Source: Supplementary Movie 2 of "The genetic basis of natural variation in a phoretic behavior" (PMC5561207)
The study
The authors compare a dauer-specific behaviour among natural isolates of the nematode Caenorhabditis elegans, and use quantitative behavioural assays and genetic mapping to study its basis. Dauers are stress-resistant, long-lived larvae. The behaviour is thought to help them associate with larger, more mobile animals such as isopods or snails (phoresy).

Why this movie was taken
It is an introductory illustration of dauer behaviour on a natural substrate, not one of the quantitative assays. It shows a dauer larva of a related species, Caenorhabditis latens, at the tip of a rotten apple. It is a single-panel colour movie, 640 by 480 pixels, with no fluorescent marker, so colours do not report any molecule. No genotype or experimental treatment is stated for this animal. No clock or scale bar is visible in the two frames supplied, and the frame interval, magnification and duration in real time are not stated. The file has 702 frames, of which about 314 are distinct, so many are repeats.

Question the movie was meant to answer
What does a Caenorhabditis dauer larva do with its body at the tip of the substrate, and how do its posture and position change over time?

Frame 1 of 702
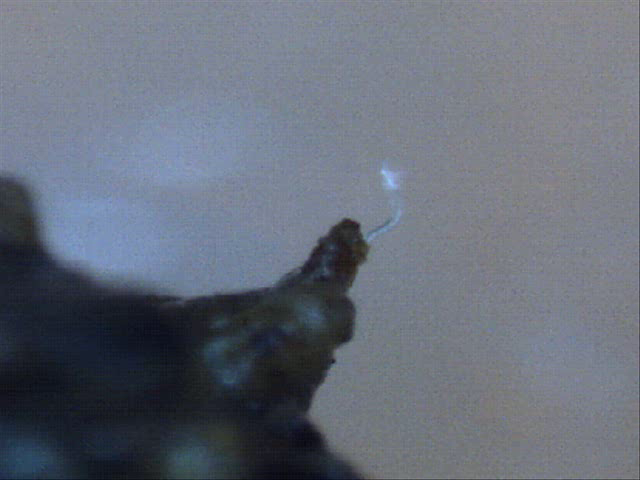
The dauer larva is standing on one end at the summit of the rotten apple, in the posture of nictation, the dauer-specific behaviour studied here. Its body leaves the side of the peak at a narrow attachment and rises free into the air in a curve, which it must be holding up against gravity and against the water film that normally pins a nematode flat to its substrate. The anchored end is presumably the tail and the free end the head, although neither can be identified at this resolution; the bright, broken-looking free portion probably reflects light or bends out of focus.

In C. elegans, dauers form under crowding, scarce food and heat. They stop feeding, live on stored fat and are sealed in a tough cuticle. Body-wall muscles along the dorsal and ventral sides bend the body against its internal pressure, and nictation there requires cholinergic IL2 sensory neurons in the head, which are remodelled in dauer. Climbing a projection and reaching out probably raises the chance of touching a passing isopod or snail.

One frame cannot show waving. The movie can test whether this larva holds still, sweeps the air or drops back, and whether its foothold moves.

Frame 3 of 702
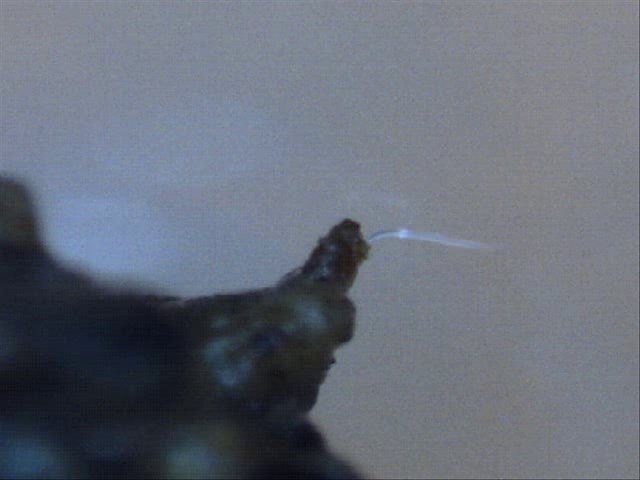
The dauer is waving: within two frames it has swung its free body from an upward curve to a nearly horizontal reach away from the peak, while its foothold stays at the same spot. The lower body now arches over close to the attachment and the rest extends almost straight, so much of the swing probably comes from muscles near the base shortening on one side and relaxing on the other, with internal pressure and the tough cuticle keeping the unsupported part stiff. A passive push by moving air is possible, but a limp fall is unlikely because the body is still held out.

The free end is smeared, consistent with motion during the exposure or with defocus. The body also looks longer than before, which supports the idea that it was partly bent out of the focal plane. Sweeping from a fixed anchor would let one larva probe a wide volume for a carrier, though no contact occurs here.

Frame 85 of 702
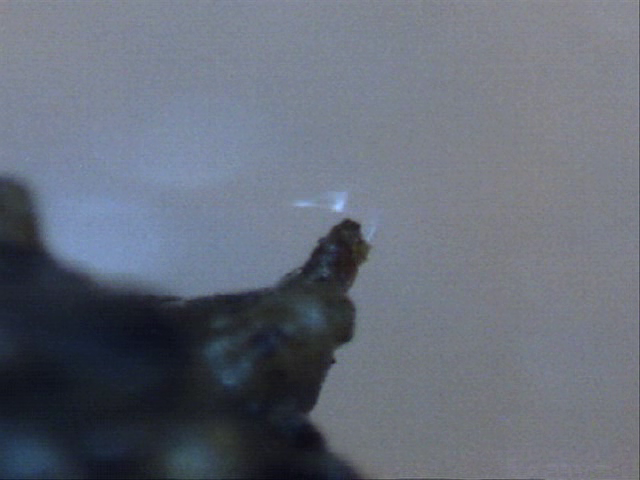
The dauer keeps nictating, throwing its free body back and forth across the peak instead of holding one pose. From the outward reach it folds back over the summit, returns to arch outward and down, then swings back to the side of the main apple mass. There it nearly disappears twice, before and after a raised, slanting backward reach, and lies low beside the summit. It reaches outward once more and folds back again, now sharply bent. The foothold stays on the same flank throughout, so the larva is waving without crawling. The repeated reversals and changing bends make a passive push by air less likely than alternating muscle contraction, though air could still contribute.

In the first near-disappearance the upright base stays visible on the flank, so the free part probably points toward or away from the camera, and the sweep is probably three-dimensional. In C. elegans, nictating dauers are described as waving in three dimensions (PMC10556881), whereas crawling bends are mainly dorsoventral; out-of-plane waving may therefore require twisting of the body or its base. A water film probably helps hold the anchored end. No carrier appears.

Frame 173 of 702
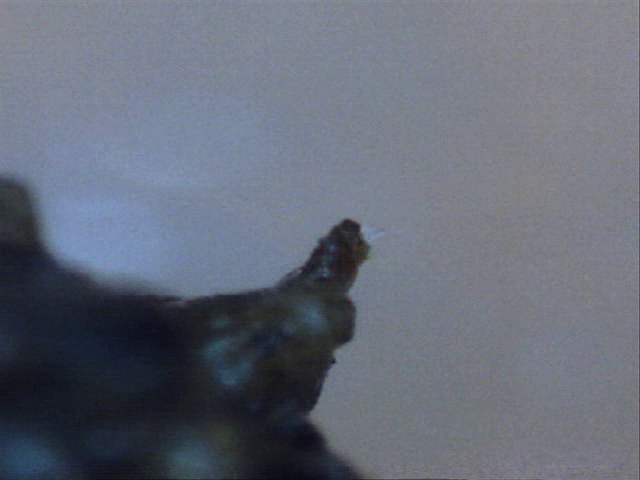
The dauer goes on nictating from the same foothold, and its anchored base swings much less than its free end. It reaches outward, back across the summit, outward again, back across, then outward and down. The returning body is kinked partway along at first, but later it lies almost straight beyond a bend beside the peak. The larva is therefore changing where it bends as well as the direction it points, which suggests that local contractions of body-wall muscle reshape a body otherwise stiffened by internal pressure and cuticle.

In the last outward reach the tip looks forked, most likely because one fast-moving end was caught in two positions; the single visible base gives no sign of a second larva. Now only a short stub remains visible. The body has probably swung along the line of sight or blurred, as after its earlier near-disappearance, but withdrawal behind the peak is possible. The stub argues against the larva having let go.

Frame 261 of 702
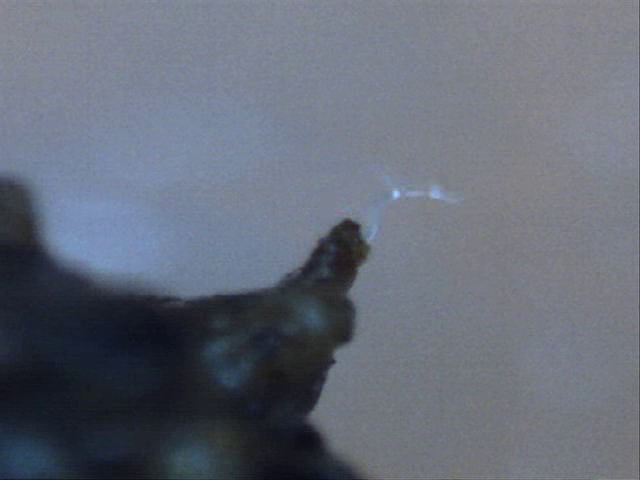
The dauer is still nictating, and its stub-like appearance was only a passing pose: in the next views the free part lies low over the summit while the short base still points outward from the same foothold, so the larva had not let go. It then reaches outward, rises back over the summit, lies low across it toward the main apple mass, arches outward, folds back over the peak in a blur, then reaches outward again. The stub was therefore probably the base seen alone as the free part swung along the line of sight on its way back.

Now its lower body stands steeply while the part beyond a sharp bend is held nearly level. Muscles near the base probably lift the body while a separate contraction farther along aims the free end, so similar outward reaches can probe different heights. This changing elevation argues against a simple side-to-side swing.

The spur at the bend probably records two positions of one moving body. A second larva sharing the foothold cannot be fully excluded, since C. elegans dauers can nictate alone or in groups (PMC8607169), but only one base is resolved. No carrier arrives, so the waving continues without visible contact.

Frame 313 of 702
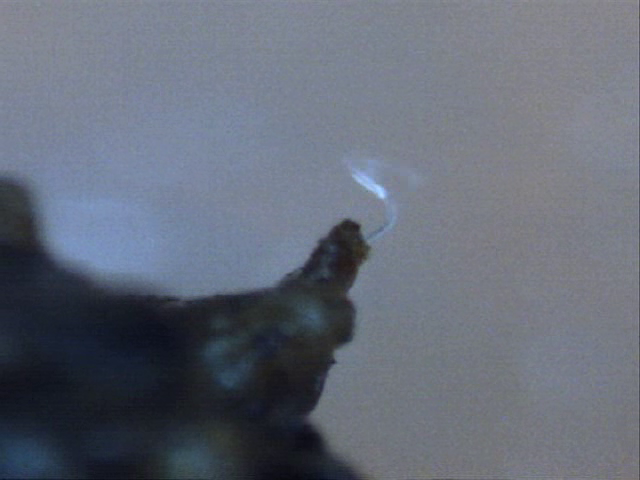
The dauer is still nictating from the same foothold, and it now reverses its reach by curling the free part of the body back while the base still leans outward. From the level outward reach it lifts slightly, sweeps over the summit, swings outward again and sinks into a long, smooth arch before bending back. In the earlier backward reach its base stood steeply; now the base slants outward and the bend sits farther along. The larva can therefore reach back with different combinations of bends.

This fits body-wall muscle contracting at different places along the body, perhaps as a wave travelling from the free end toward the base, but these samples are too sparse to show its direction.

The free part smears into faint extra arcs while the base stays sharp, so the unattached end moves fastest. The outward arch resolves into one body, which weakens the second-larva explanation for the earlier spur. No carrier appears.

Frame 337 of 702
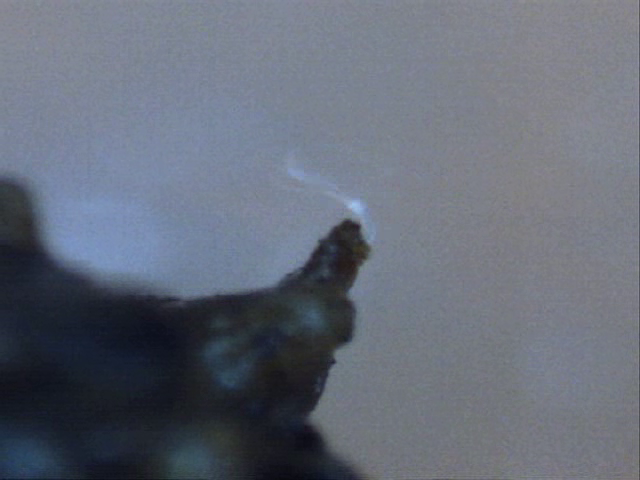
The dauer is still nictating, and it completes another cycle: it uncurls into an outward reach, then throws its body back over the summit. It first straightens into a slanting, almost rod-like pose, probably by relaxing the muscles that held the curl while the opposing side shortens, with internal pressure and cuticle keeping the body stiff. The outward pose changes little before the swing back, which smears the larva into separate faint segments on both sides of the peak, so this return is fast relative to the exposure or frame blending.

The lower body joins in this time, pivoting from a slant to nearly upright and blurring too, while the foothold stays put. The backward reach now has its main bend just above the attachment, rather than farther along as in the earlier curl. Because the larva straightened in between, this is probably a new bend, and it does not show a contraction wave travelling toward the base. No carrier appears.

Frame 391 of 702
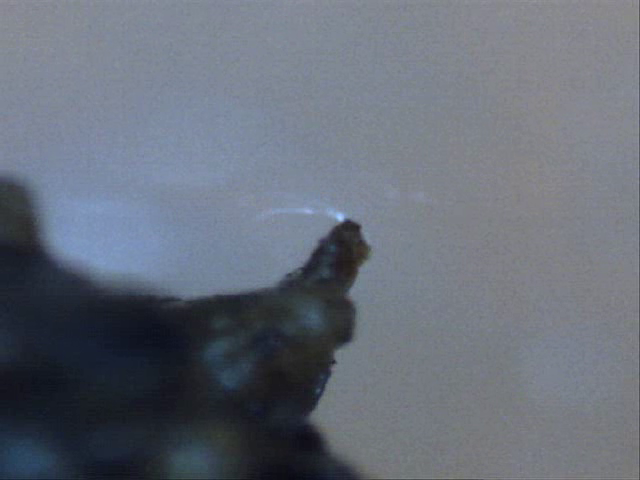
The dauer is still nictating, with a full outward-and-back stroke, a briefer outward pose, and a final pose laid low across the summit toward the main apple mass. From the backward reach its free part swings outward first while the base stays nearly upright; the base then leans out and the body forms a long arch that droops toward the tip. On the return the free part is already above the summit while the base still points outward, and only then does the base start to rise. The base thus lags in both directions, as it would if bending spread from the free end, although frame blending could mix two poses in a single view.

The body next shrinks to a faint upright base with a compact bright patch beyond it, probably because much of it points along the line of sight. This again supports a sweep in three dimensions.

In the low backward pose the base is hard to see, but a faint strip still runs up the outer flank from the foothold, so the larva probably keeps its anchor. Well below it the apple's surface bulges slowly outward with shiny glints; spreading fluid is one guess. No carrier appears.

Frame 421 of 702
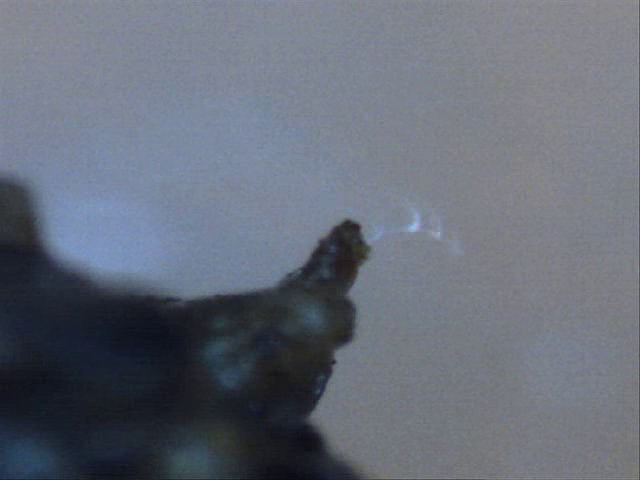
The dauer is still nictating, and it makes two outward swings along nearly the same path, with a return over the summit between them. From its low backward pose the free part sweeps outward while the base is still close to upright; the base then leans down into a long, nearly level reach. On the return, the free part lies above the summit while the base still points outward, then the base rises, and the larva swings outward again. The lower body stays on the outer flank throughout, at the same foothold. In each direction the free part moves before the base, which fits bending that spreads toward the foothold.

In both outward swings, two bright patches along the body leave neighbouring arcs above it. They are probably reflections from the moving cuticle, and suggest that the middle of the body swings largely as one stiff piece about a bend near the attachment. The similar paths fit a repeated motor pattern of alternating body-wall muscle contraction, though gravity and elastic recoil may assist the downstroke. No carrier appears.

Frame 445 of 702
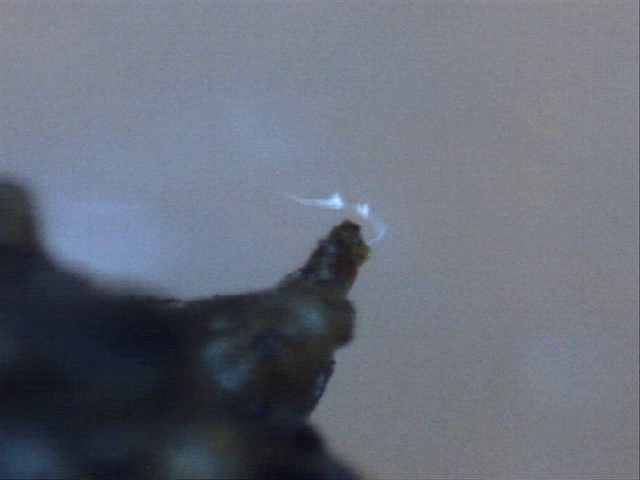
The dauer is still nictating: it completes its outward stroke, holds a long, drooping arch, then curls back over the summit from the same foothold. While it reaches outward, its base is sharp but its far end fans into a pale smear, so the free end is probably still sweeping while the anchored part stays nearly still.

The return begins with the base still slanting outward and the free part already folded back above it. The base then bends up close to the peak, and the free part reaches farther toward the main apple mass. The bend thus ends nearer the foothold, this time without a visible straightening in between. That fits bending that starts farther out and spreads toward the base, as a head-to-tail contraction wave would if the free end is the head. The base pivoting after a separate curl could look the same, and the first folded pose is faint and probably blended. No carrier appears.

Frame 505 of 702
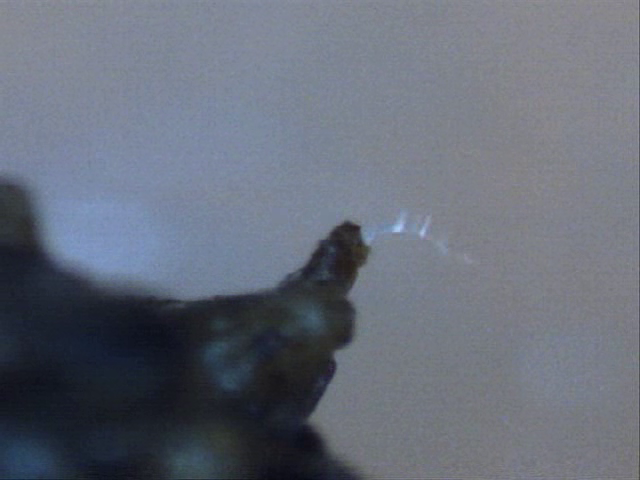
The dauer is still nictating, making three outward reaches separated by two returns over the summit, all from the same foothold. It varies the height of these reaches: first the body slopes steeply down, then it rises with its end curving upward, and now it arches out with a drooping tip. This variation qualifies the earlier idea of a stereotyped stroke: the larva repeats the alternation but spreads its reach over different heights, probably widening the space it probes for a carrier.

The upturned reach curves opposite to the arches, so opposing body-wall muscles probably take turns as the shortening side, although a free end lagging or leading during a fast swing could look similar. Its blur leaves the stroke's direction uncertain, so it cannot settle whether bending spreads from the head. In the latest low backward pose, the base is visible on the outer flank, which further supports a fixed anchor. No carrier appears.

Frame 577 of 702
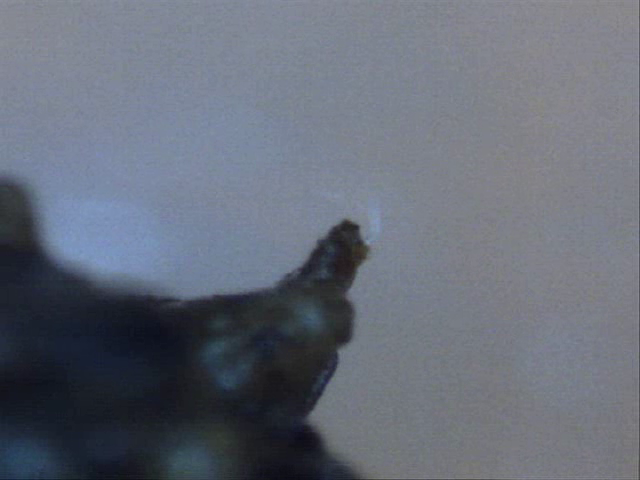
The dauer is still nictating from the same foothold, and it alternates outward reaches with folds back over the summit. Its body first shrinks to a slanting stub, probably because the free part points along the line of sight or has blurred. It then reaches outward with its end turned upward beyond a kink, droops into a long arch, folds back, arches out again, and now swings back with its base blurred and nearly upright.

In the earlier fold the base stays sharp and slants outward while the free part doubles back, so the two regions can bend independently. The base joining in now fits bending that spreads toward the foothold, but these are separate strokes and cannot show its direction.

In crawling C. elegans, cholinergic motor neurons contract muscle on one side while GABAergic neurons relax the other; similar alternation probably drives this waving. The upturned end may reflect opposite bends along the body, or blending of a fast-moving tip. No carrier appears.

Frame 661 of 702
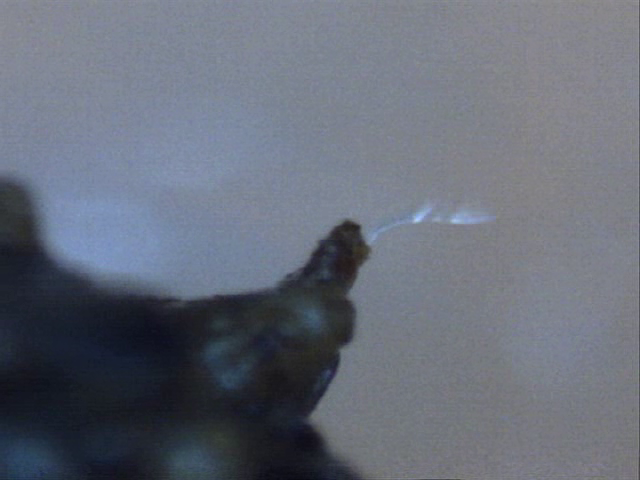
The dauer is still nictating from the same foothold. It extends nearly level, with its outer part doubled into two close outlines, fades to a stub with faint traces beyond it, and reappears in a second outward reach. It then folds back over the summit: the free part lies above the summit while the base still slants outward, and over the next views the base rises step by step to upright until the body forms one continuous backward arc. For a time only the upright base shows, then the body lies back across the summit and swings outward again.

Because these poses follow one another within a single return, they strengthen the idea that bending spreads toward the foothold, like the head-to-tail wave of crawling C. elegans (PMC6173582) if the free end is the head. The base could still be pivoting late under its own muscles, or lagging passively.

In the final reach, bright patches along the body smear upward while the base stays sharp, so the larva is still sweeping about its anchor. The persistent waving without visible contact suggests internally generated movement, though unseen air or odour cues could contribute.

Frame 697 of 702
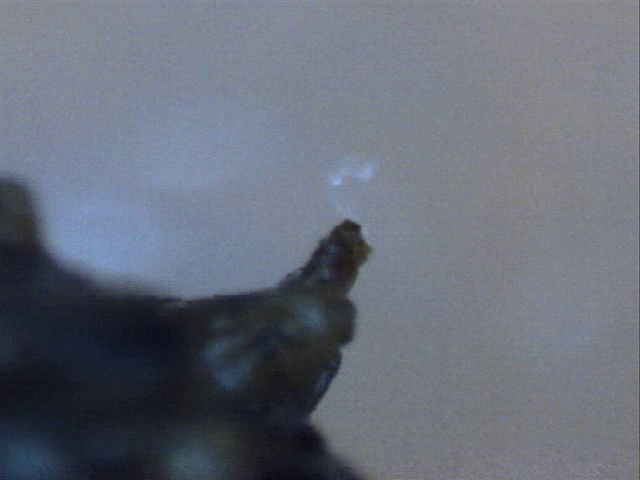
The dauer is still nictating, and it now hangs its visible body straight down along the flank below its foothold before raising it above the summit again. Earlier outward arches also carried the tip below the foothold, but there the body rose or levelled near its base first. It begins with a sharp, nearly level outward reach, arching down near the base and turning up at the tip. Because this is one clean outline, the upturned end seen earlier was probably real: muscles on opposite sides can shorten at different points along the body.

The larva then sweeps back over the summit in a blur and straightens, the base leaning outward at first and rising after the free part has crossed. Next, only a short piece slopes down the outer flank, so the rest is probably foreshortened, blurred or hidden. Its rise afterward suggests active lifting rather than a slip or collapse, with elastic recoil perhaps helping.

In the raised pose the lower body is faint but can be followed onto the outer flank above the foothold, so the anchor has probably not moved. No carrier has appeared by this near-final frame.

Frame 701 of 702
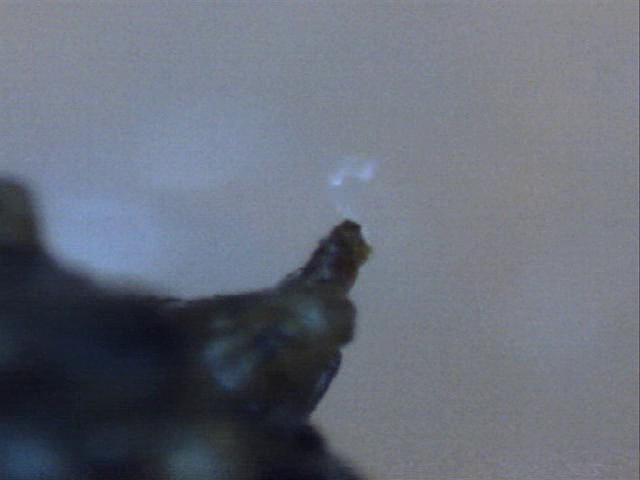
The dauer does not visibly change over these last few frames: it stays raised above the summit, with a faint lower body leading up to a curved, bright free part. These frames repeat a single view, so this is not evidence that the larva has paused.

The larva ends the movie still held up in the air, so body-wall muscle working against internal pressure and a stiff cuticle is probably still supporting it. The faint lower body passes the summit onto the outer flank above the usual foothold, which suggests that the larva is still attached there, although the contact itself is not resolved.

Over the whole movie, this dauer answered the question by waving from an essentially fixed base, making about twenty outward reaches alternating with folds back over the summit, and changing its bends and reach without crawling away. No carrier arrived, so the movie shows the searching posture but not boarding.

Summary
The dauer is nictating: it holds one end on the apple's peak and waves the rest of its body in air. Body-wall muscles probably bend it by shortening on opposite sides in turn, while internal pressure and tough cuticle keep the unsupported part stiff. In C. elegans, IL2 sensory neurons regulate nictation (PMC8607169), and mutants with defective IL2 cilia did not transfer to flies (PMC10556881); this movie does not test them.

The larva stands curved upward at frame 1 and reaches outward by frame 3. From then to 697 it alternates outward reaches with folds back over the summit, about twenty times. It nearly vanishes around 43 and 61 and shortens to a stub by 173, but lies back over the summit by 181, so the sweep is probably three-dimensional. Its reach varies in height, with the tip far below the foothold in the outward arch at 465, and the visible body hangs down the flank at 687 to 693. At 701 it is raised again. No carrier appears, so boarding is not seen.

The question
The movie answers clearly for behaviour and position, partly for mechanism. The dauer stands on one end and waves, changing direction, height and bend location without crawling away. Frame 1 shows the upward curve, 261 a bent outward reach, 391 a low backward reach, 577 a blurred backward swing, and 701 a raised, curved final pose. The foothold stays on the outer flank; at 391 and 701 the lower body is only a faint strip there. The file holds about 118 different views, a new one every six frames. Outward reaches typically return every four to six views, but irregularly, and fast strokes between views could be missed. Real times are unknown because the frame interval is not stated, and head and tail are not identified. Nictating C. elegans nearly always raise the head end, but occasionally the tail (PMC10393159).

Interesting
First, the free part often leads the base, in both directions. In returns the free part is over the summit while the base still leans outward, and the base rises afterward (361 to 367, 409 to 415, 439 to 451, 619 to 631). In outward swings the base also lags (343 to 355, 397 to 403). This could be a bending wave travelling from the free end, two regions bending separately, or a base that lags passively. Confidence is moderate for the order, low for its cause, because single views can blend two poses; high-speed imaging with curvature tracking and muscle calcium reporters would separate these.

Second, foreshortening suggests waving in three dimensions, as described for nictating C. elegans (PMC10556881), although crawling bends are mainly dorsoventral. The larva may twist its body or roll its base, or activate muscle quadrants unequally. Confidence is moderate for the sweep, low for its cause; two synchronized cameras and quadrant-resolved calcium imaging would test it.

Third, the outer flank well below the peak swells gradually: the change starts low on the flank in the first third of the movie, climbs, and fills the notch above after about frame 517, ending as a smooth, shiny-edged bulge less than a tenth as thick as the larva's longest reach. The peak itself does not drift, so this is not camera movement. It could be spreading fluid, which would matter for adhesion and climbing, or another animal arriving. Confidence is good for the change, low for its identity; focused close-up imaging under controlled humidity would test it.

